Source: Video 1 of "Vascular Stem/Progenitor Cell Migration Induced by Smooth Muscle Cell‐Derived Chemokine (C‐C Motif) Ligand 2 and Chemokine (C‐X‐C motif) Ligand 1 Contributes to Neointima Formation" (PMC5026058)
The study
The authors culture Sca-1+ vascular progenitor cells from mouse vein grafts (vena cava grafted to the carotid artery) and test whether factors released by smooth muscle cells affect how these cells move, in culture and in injured mouse arteries.

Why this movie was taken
It is the control of a pair used for single-cell tracking. Progenitor cells are kept in serum-free medium without smooth muscle cell conditioned medium; the companion movie shows cells given conditioned medium. One panel, greyscale transmitted-light time lapse, no fluorescent marker described. Coloured dots mark individually tracked cells and coloured lines appear to be their paths so far; colours are reused between cells and no meaning is given for them. 111 frames; the paper gives a 20 h incubation, but no frame interval or clock is given. The scale bar is labelled 240 (unit garbled, probably µm). The match to Video 1 is from the caption; the condition is from the main text.

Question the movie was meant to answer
How do single progenitor cells move in control medium, in speed and in persistence of direction, for comparison with conditioned medium?

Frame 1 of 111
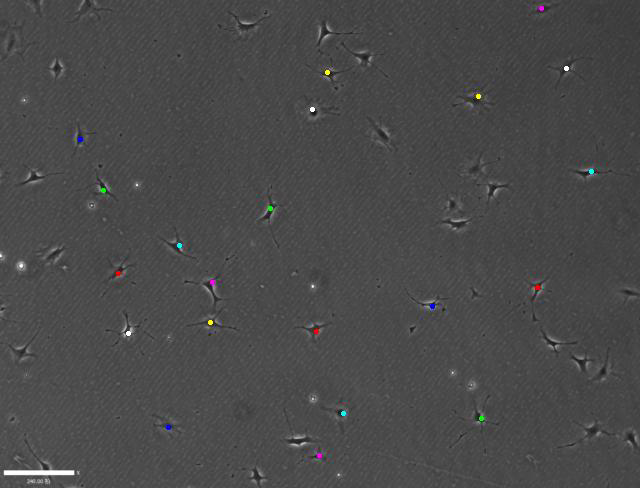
These are Sca-1+ progenitor cells from mouse vein grafts, mesenchymal-like cells that crawl individually over the dish. In crawling cells generally, Rac- and Arp2/3-driven actin assembly pushes out a protrusion, integrins anchor it, and actomyosin contraction under Rho pulls the body forward and frees the rear. A cell keeps its heading only while one protrusion stays dominant; attractants or growth factors can strengthen that bias or simply raise motility. Here the medium lacks serum and smooth muscle cell factors, so the movie measures the cells' baseline speed and directional persistence.

At the start, most cells are attached and spread, with compact bodies drawn into two to five thin processes, some reaching roughly 100 µm or more if the scale bar is in micrometres. Many are stellate, with arms pointing several ways and no obvious broad leading edge, which suggests competing protrusions rather than a settled front, though one frame cannot show which arms are advancing. The cells lie sparsely, with few contacts, so crowding should constrain them little. Their orientations share no evident axis. A few small, rounded, refractile objects are probably poorly attached or dying cells, or debris. The marked cells have no paths yet, so their motility is still unknown.

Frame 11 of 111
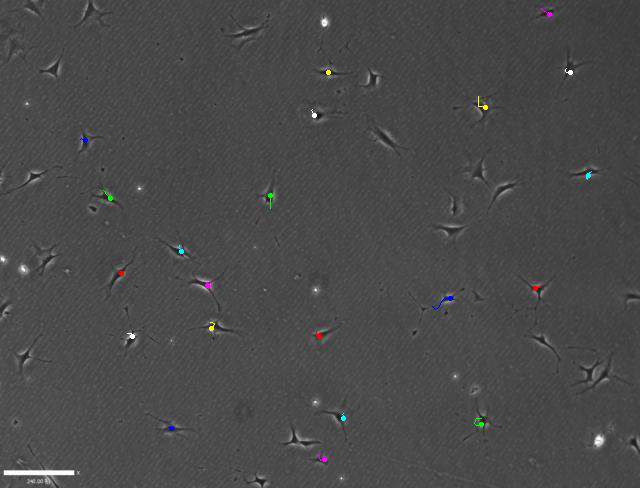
The progenitor cells are crawling, but mostly rearranging arms around nearly fixed bodies. The whole field, debris included, drifts together by about 14 µm (if the bar is 240 µm), so the similar short paths of many cells overstate their crawling; allowing for this, most tracked cells shift by only about 5–20 µm. One near the lower right loops back almost to its start, as expected if protrusions keep competing. Small kinks may partly reflect dot placement. The clearest mover, right of centre, first wavers, then heads along one extended arm for roughly 65 µm, leaving thin strands and a remnant behind. Another cell advances away from its long tail, part of which stays on the dish. Rear adhesions there probably held while contraction pulled the body forward, tearing or thinning the tail.

Near the bottom, a spread cell rounds up, becomes a bright doublet and re-spreads as two adjoining cells, which is best read as mitosis, so proliferation continues without serum. Two other cells, at the top and lower right, have just rounded up; they may be dividing or detaching.

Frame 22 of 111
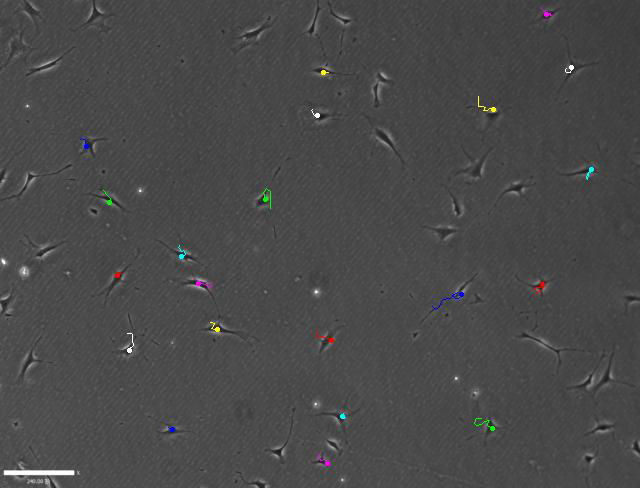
The progenitor cells remain motile but gain little distance, while several divisions finish around them. The two cells that had rounded up were dividing: the top one becomes a doublet and re-spreads as two elongated daughters, and the lower-right one flattens into what looks like a pair. A third, in the upper middle, rounds, splits and re-spreads within this interval. The earlier sister pair near the bottom separates, one apparently travelling farther than most tracked cells, probably as newly rebuilt adhesions favour outward protrusions.

Among tracked cells, the earlier fast mover slows and wavers although its front arm lengthens. Its long tail stays anchored behind it, so rear adhesions may be holding it back. The central cell advances along its upper arm, then backs up, suggesting that the first protrusion lost dominance. The lower-right cell that had looped now moves steadily away. Baseline heading thus switches within single cells, with no shared direction among them.

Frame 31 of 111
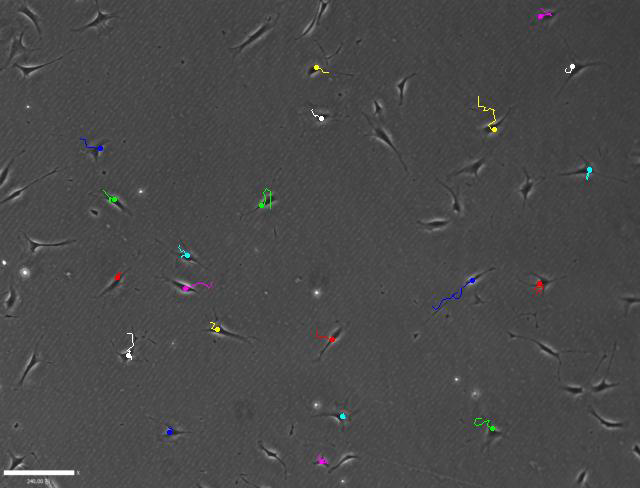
The progenitor cells still change heading one by one, and tail release now seems to help govern how far they go. The earlier fast mover, right of centre, advances again along its front arm, roughly 55–60 µm if the bar is 240 µm. Its long tail is much less evident, consistent with lost rear adhesion, though its track hides part of it. Near the bottom, an untracked cell loses a long process, leaving a detached fragment on the dish, and two cells at lower right draw in long arms as their bodies shift the opposite way. Probably myosin contraction outpaces adhesion turnover there.

The upper-right tracked cell turns sharply and travels about 70 µm, while the one left of centre keeps a steadier course. The lower-right cell that had been leaving its loop has stalled, so that run was brief.

The upper-middle sisters stay joined as an arc, then part: one shortens, while the other moves off and re-elongates. No new mitotic rounding is clear.

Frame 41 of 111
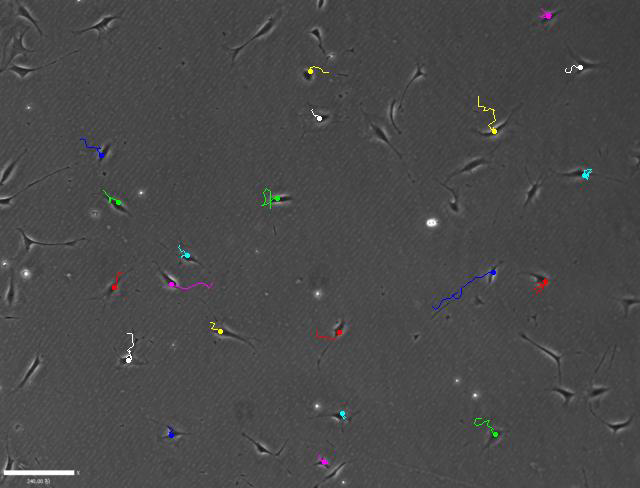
The progenitor cells now show how much persistence varies within this control population. The fast mover, right of centre, makes its straightest run yet, about 80 µm if the bar is 240 µm, so one front probably stayed dominant once its tail gave way. The central cell does the opposite: it drops its several arms, lines up on a single axis and moves roughly 60 µm back across its own loop, so here polarity was rebuilt in a new direction. The upper-right cell that had just run far stalls.

Above the fast mover, an untracked spindle cell quickly pulls in to a bright sphere, with thin strands briefly left at its poles, and begins to look two-lobed. This fits mitotic rounding, though division is not yet clear.

The shortened upper-middle sister re-elongates while the other moves on, trailing a thin tail. The top sisters also part, in opposite directions. Newly divided cells thus regain polarity independently.

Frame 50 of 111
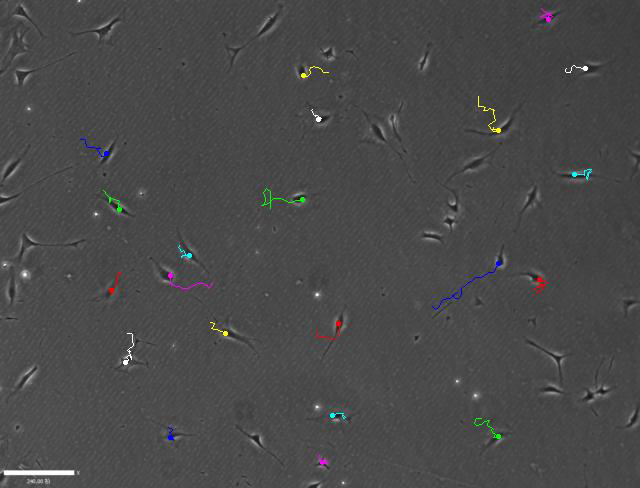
The progenitor cells keep crawling with independent headings, and two more divisions finish. The bright sphere above the fast mover was mitotic: it splits into a doublet, then re-spreads within a few frames as two daughters, one bipolar and the other star-shaped. At lower right, another untracked cell rounds up, divides and flattens into a pair lined up along the long axis it had before rounding. The thin upright strands beside it are tails that it and a neighbour had already shed, so they are not simply its mitotic retraction fibres. In cultured epithelial cells, retraction fibres left at rounding store the mother's shape and guide re-spreading into her footprint (PMC7614879); fibres too fine to see may do so here.

The central cell is now the most persistent, continuing about 85 µm along its rebuilt axis if the bar is 240 µm, so its new front has stayed dominant. The fast mover slows and turns onto a new arm, covering roughly 40 µm. The right-hand cell that had jittered in place breaks out along its long axis. The upper-middle sister with the thin tail loses it early, shortens, then re-elongates, again consistent with rear release. Most other tracked cells barely advance, so persistent runs remain temporary and cell-specific.

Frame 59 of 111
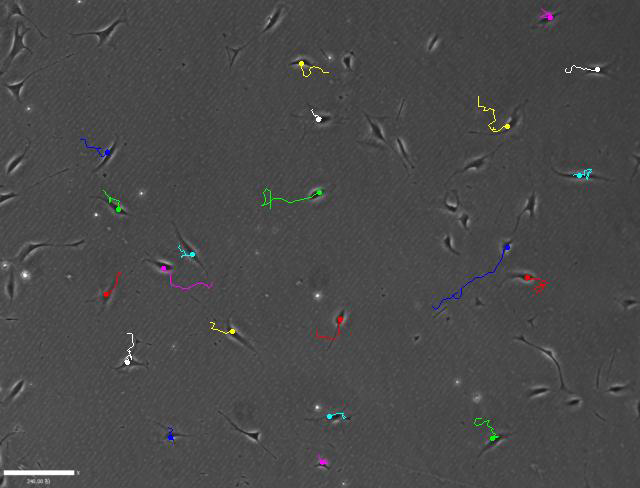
The progenitor cells are still migrating one by one, and several are leaving anchored tails behind. In the upper middle, an untracked spindle cell slides roughly 90 µm (if the bar is 240 µm) past its neighbour, while its old process breaks away and stays on the dish. A cell at the left edge likewise parts from its long process. Contraction probably outpaced adhesion release, so the tail tore or thinned.

The central cell and the fast mover each continue about 60 µm, so the fast mover's turn has become a new run. The upper-right cell that had stalled restarts along its other arm, its former side arm now thin.

The newest lower-right daughters separate sideways to roughly 150 µm apart, leaving the upright strands between them. They start out along their mother's old axis rather than along these shed tails, so inherited shape fits their path better than guidance by the strands. The daughters above the fast mover instead shift the same way, one shortening before re-elongating. No new mitotic rounding is clear, and many tracked cells barely advance.

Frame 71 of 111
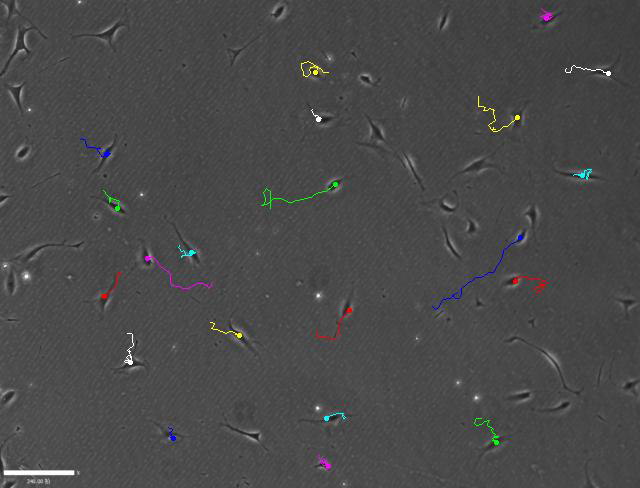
The progenitor cells still show individual, temporary persistence, and tail loss again accompanies movement. The central cell and the fast mover each keep their heading for about 60 µm (if the bar is 240 µm). The fast mover is now close to the cell above it, so contact might soon redirect it. The cell left of centre also covers about 65 µm, pointing its body along its new course. By contrast, the upper-right cell advances early and then stalls, while a tracked cell near the top curls back toward its starting point: it spends path length for little net displacement.

An untracked cell at the upper left parts from its long process, which stays on the dish as a fragment, probably because distal adhesions outlasted the thinning tail. The newest lower-right daughters continue apart, to roughly 270 µm, one elongating and the other becoming star-shaped. Nearby, a long arched cell stretches at both ends, consistent with opposing protrusions. A few untracked cells shorten, but no new division is clear.

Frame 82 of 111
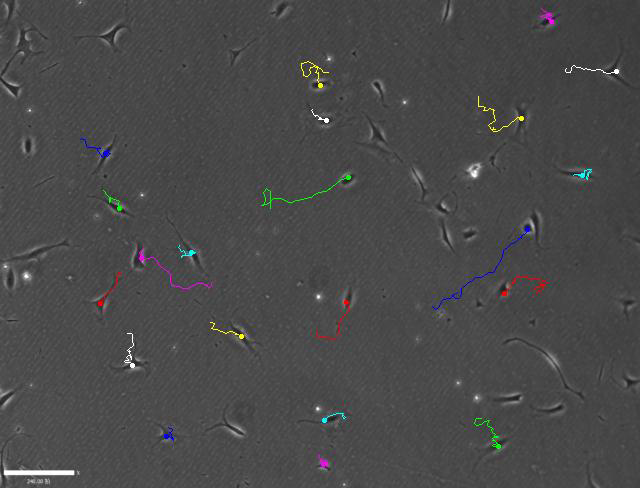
An untracked progenitor cell above the fast mover abruptly loses its spread shape. It arches, then pulls its body into a bright sphere within a few frames, leaving the branched end of one of its own arms on the dish as a small darker piece joined by a thin tether. Only one cell lay here before, so this piece is a remnant of that cell rather than a neighbour. The sphere stays smooth for several frames, then becomes two-lobed at the end of the interval. Mitotic rounding followed by cleavage is the likely reading; blebbing during cell death would also make a lobed sphere, and re-spreading would exclude it.

The fast mover slows, gaining roughly 35 µm (if the bar is 240 µm) as it comes alongside the cell above. Contact may be restraining its front, although it has not turned away. The central cell keeps its heading for about 50 µm. The right-hand cell beside the fast mover bends onto a new course, and the looping cell near the top leaves its loop, while the cell left of centre stalls. Persistence is still gained and lost cell by cell.

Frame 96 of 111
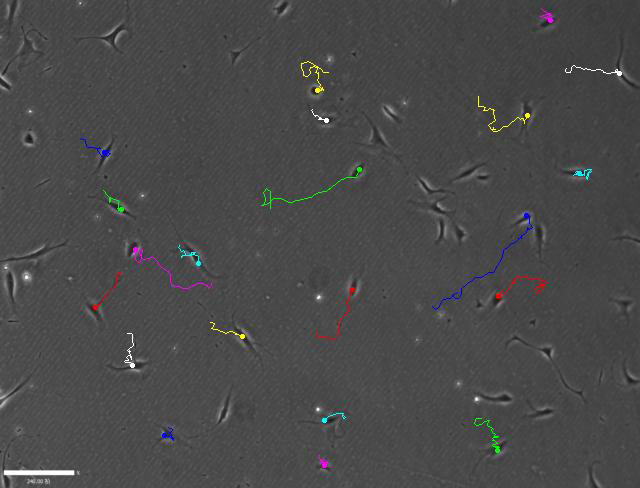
The bright sphere above the fast mover has divided. Its two lobes become separate cells within about two frames: one stays compact at first, while the other re-spreads along the old tether, rejoins the anchored arm end and becomes a long spindle on the mother's former axis. One cell has become two, which rules out the cell death I had considered. Here a piece of the mother left on the dish seems to steer one daughter's re-spreading, probably through adhesions that survived rounding.

The fast mover first stalls against the cell above, then slips past and turns away, about 50 µm net if the bar is 240 µm, while that neighbour shifts the opposite way. This resembles contact inhibition of locomotion, in which contact suppresses the touching protrusion and a new one forms elsewhere, though a spontaneous turn remains possible.

The central cell keeps its heading for another 45 µm or so. At the bottom, an untracked three-armed cell becomes a spindle, and the long arched cell gathers its body into a compact mid-region between thin arms. Many other tracked cells barely advance.

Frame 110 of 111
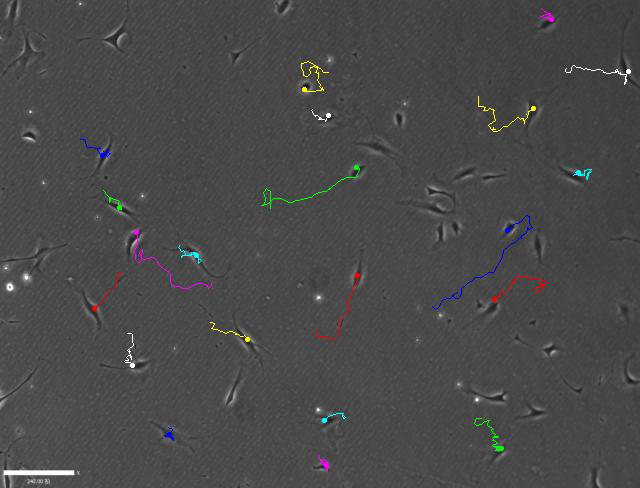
The progenitor cells end as they began, crawling independently, with runs that start and stop cell by cell. The central cell's long run stops with almost no net gain, whereas the fast mover turns back sharply and travels about 80 µm (if the bar is 240 µm) away from its neighbours. The compact cell left of centre re-elongates and restarts for about 60 µm, probably by rebuilding a dominant front. The newest compact daughter lengthens and moves clear of its spindle-shaped sister.

The long arched cell at lower right breaks from its stretched arms, first the lower one and then the upper: a small star-shaped body remains between fragments on the dish. This fits contraction against firmly anchored ends, supporting opposing pulls rather than a productive front.

At the left edge, a spindle cell shortens into a bright sphere within a few frames. Mitotic rounding is likely, but the sphere has not split, so detachment or death remains possible.

Overall, many cells gain little distance. The paths lean slightly one way, but debris on the dish has drifted the same way by about 40 µm since the start; without that drift the cells show no shared direction. Absolute speed needs the missing frame interval.

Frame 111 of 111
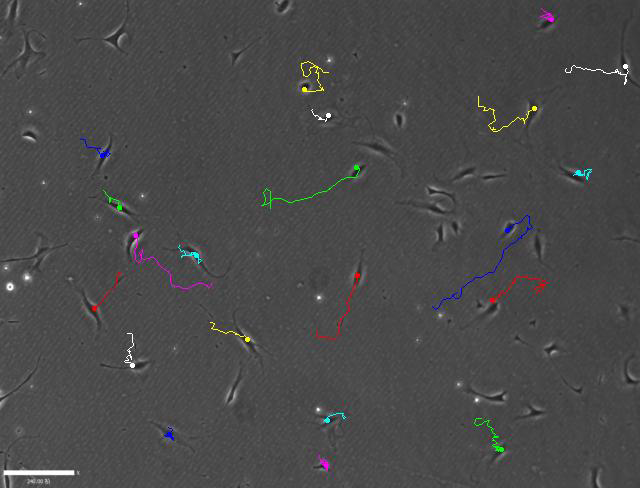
The progenitor cells do not visibly change over this last single step: bodies, arms and the fragments left on the dish keep their shapes. Crawling at this baseline is therefore too slow to resolve in one frame, and the runs described earlier build up only over many. A few track points shift slightly, most clearly at the far upper right, without a matching move of the cell body. This strengthens the earlier suspicion that small kinks partly reflect dot placement, which would add path length and make slow cells look less persistent than they are.

The sphere at the left edge remains bright and unsplit, so its fate stays open. The movie ends with cells that can polarise and run without smooth muscle cell factors, but mostly hold a front only temporarily. Whether those factors raise speed, persistence or both needs the companion movie.

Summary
Sca-1+ progenitor cells in control medium crawl one by one, each pushing out several arms that compete to become the front. In crawling cells generally, actin assembly extends the front while actomyosin contraction pulls the body and frees the rear. Here stellate cells (frame 1) mostly rearrange arms in place at first, and many later become spindle-shaped (by frame 31). Runs start when a cell settles on one axis: the central cell backtracks until about frame 31, holds its heading to about frame 96, then stalls. The fast mover runs over much of frames 1–82, meets a neighbour, and turns back by frame 110. Others circle or barely move. Long tails stay anchored and sometimes tear, leaving fragments (frames 31, 59, 71, 110). At least six divisions finish by frame 50, and a seventh around frames 82–85. One sphere at the left edge remains unresolved at the end.

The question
The movie answers this largely, except for absolute speed. Without smooth muscle cell factors, single cells move very unequally, with temporary, cell-specific persistence. The dish itself drifts by about 42 µm (debris and cells together, a third of it by frame 11; assuming a 240 µm bar), which adds a false shared lean to the drawn paths. With drift subtracted, the 21 tracked cells show no shared direction and end about 7 to 380 µm from their starts, median about 80 µm. Net distance divided by path length (sampled every five frames) runs from 0.05 to 0.77, median about 0.37. The central cell and fast mover show long runs (frames 31–96 and 31–82); the looping cell near the top curls back (frames 59–71), and two cells near the bottom end within about 20 µm of their starts, no more than dot jitter could give. If the movie spans 20 h, net rates are roughly 0.3–19 µm/h and path speeds about 7–30 µm/h, but no interval is given. In the companion movie with conditioned medium, 28 tracks treated the same way give a median net distance near 170 µm and a ratio near 0.57, suggesting straighter travel; path length rises less clearly. With one field each and an assumed equal frame interval, that comparison is only tentative.

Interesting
First, untracked cells divide without serum, and daughters separate and repolarise independently. One daughter re-spreads along a tether into an arm end its mother had left on the dish (frames 82–87). Autocrine signals or residual serum effects could sustain division. I am confident of division, not of its cause. EdU labelling after longer starvation or growth factor receptor inhibition would test it; tracking every cell would show whether choosing non-dividing cells biases the baseline.

Second, rear detachment may limit motility. Displacement often accompanies tail loss, and anchored fragments remain; one arched cell breaks from both arms. I am moderately confident of the association, less so of causation. Imaging paxillin and myosin while varying adhesive ligand density, or inhibiting calpain or ROCK, would test it.

Third, single-axis shape may enable runs: the central cell loses its arms before its longest run, and a compact cell left of centre re-elongates before restarting. Some spindle cells barely move, so shape alone is insufficient, and my confidence is low. Time-correlating shape with displacement, alongside a Rac activity sensor, would show whether polarity precedes movement.

